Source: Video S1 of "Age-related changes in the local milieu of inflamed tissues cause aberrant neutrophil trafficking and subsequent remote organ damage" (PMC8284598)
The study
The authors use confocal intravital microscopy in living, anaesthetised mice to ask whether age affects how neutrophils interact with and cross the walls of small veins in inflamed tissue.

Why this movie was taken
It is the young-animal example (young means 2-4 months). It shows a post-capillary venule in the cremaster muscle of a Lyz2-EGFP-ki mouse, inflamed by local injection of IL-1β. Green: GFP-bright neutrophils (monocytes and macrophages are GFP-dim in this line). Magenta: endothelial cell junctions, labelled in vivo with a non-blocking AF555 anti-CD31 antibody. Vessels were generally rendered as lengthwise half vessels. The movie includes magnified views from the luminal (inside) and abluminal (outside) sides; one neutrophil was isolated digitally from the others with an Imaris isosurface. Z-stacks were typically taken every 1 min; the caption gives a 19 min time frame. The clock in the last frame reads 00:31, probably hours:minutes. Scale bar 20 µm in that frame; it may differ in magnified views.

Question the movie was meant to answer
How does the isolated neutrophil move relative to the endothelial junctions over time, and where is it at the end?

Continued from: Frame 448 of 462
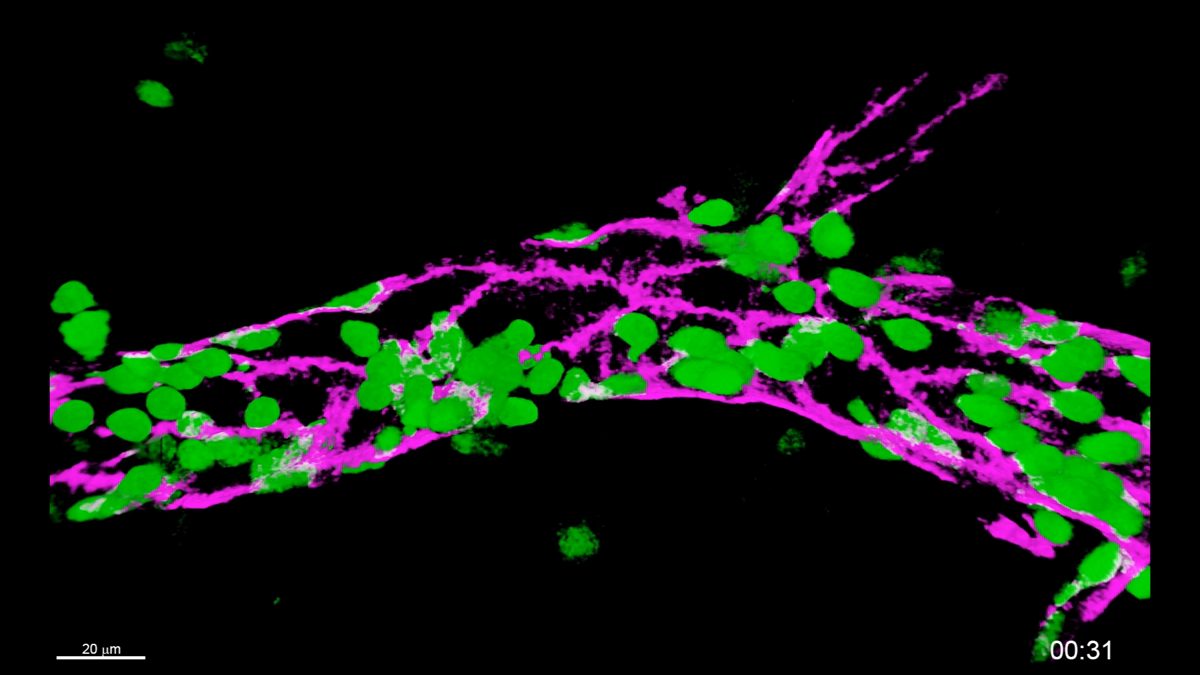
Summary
IL-1β-inflamed venular endothelium holds neutrophils at its wall and lets them pass between cells through small junctional openings that reclose. From 00:12 to 00:15 the tracked neutrophil shifts about 5 µm over a corner where CD31 borders converge, probably probing for an exit. From 00:16 to 00:21 it pinches into a dumbbell and moves its body into a second lobe across the corner. A narrow process extends at 00:21–00:22, and by 00:24 the bulk has flowed into it while its tip advances about 8 µm. Rotating the 00:24 volume shows the front, neck and slim rear uncovered from outside, with a CD31 border across only the luminal face of the neck. The cell is therefore mostly abluminal and runs beneath that border, and probably only its thread-like tail is still in the corner. Actomyosin contraction probably helps this transfer, but no force or myosin signal was imaged. In the next view, at 00:25–00:26, the tail has left and the corner's CD31 borders meet again. The cell passes other borders at 00:27–00:28, stretches along the vessel, shifts a few micrometres and rounds into an oval by 00:31. Surrounding junctions largely keep their layout.

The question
The neutrophil reaches a junctional corner, threads through it from lumen to outside over about nine to ten minutes, releases its tail, and crawls away beneath neighbouring endothelium without returning to the exit. The movie answers the path and direction clearly. Frames 185–272 show entry and transfer, frames 278–337 show at 00:24 that all but the tail is probably outside, and frame 374 shows release and crawling, labelled "Sub-EC crawling" by the authors. The exact rim of the pore is not seen, because the cell itself covers the corner. The end position is answered partly. In frames 403–448 the cell is clear of its exit junction and most likely abluminal, but whether it is still beneath the endothelium or farther out cannot be read without pericyte or basement membrane labels. One cell cannot show how typical this is, or any effect of age.

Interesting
1. The body moves in two steps: across the corner (00:16–00:21), then past the adjoining border (between 00:22 and 00:24). The first is probably the true crossing and the second a squeeze beneath the next junction while the tail still holds the corner. The two steps are fairly certain, their meaning is moderately so, and the timing of the second is uncertain because the cell's shape is not updated at 00:23. Imaging nuclear and endothelial-membrane labels every 10 seconds, with and without myosin II inhibition, would test this.

2. The exit is a multicellular corner whose CD31 borders meet again within about two minutes of the last view of the tail there. Corners may open easily and reclose fast, limiting leak; blood endothelial tricellular corners are reported as preferred crossing sites (PMC11294460). Confidence is moderate, since CD31 continuity does not prove a restored seal. Labelled VE-cadherin plus a dextran tracer, and exit counts normalised to corner length, would test it.

3. Neutrophils cluster densely beside the same thick CD31 border at both 00:12 (frame 62) and 00:31 (frame 448). This may be a shared exit hotspot, but confidence is low because no cell there was followed between those times. Tracking every cell there, then mapping junctional chemokines and underlying pericyte gaps, would separate shared exit from simple crowding.

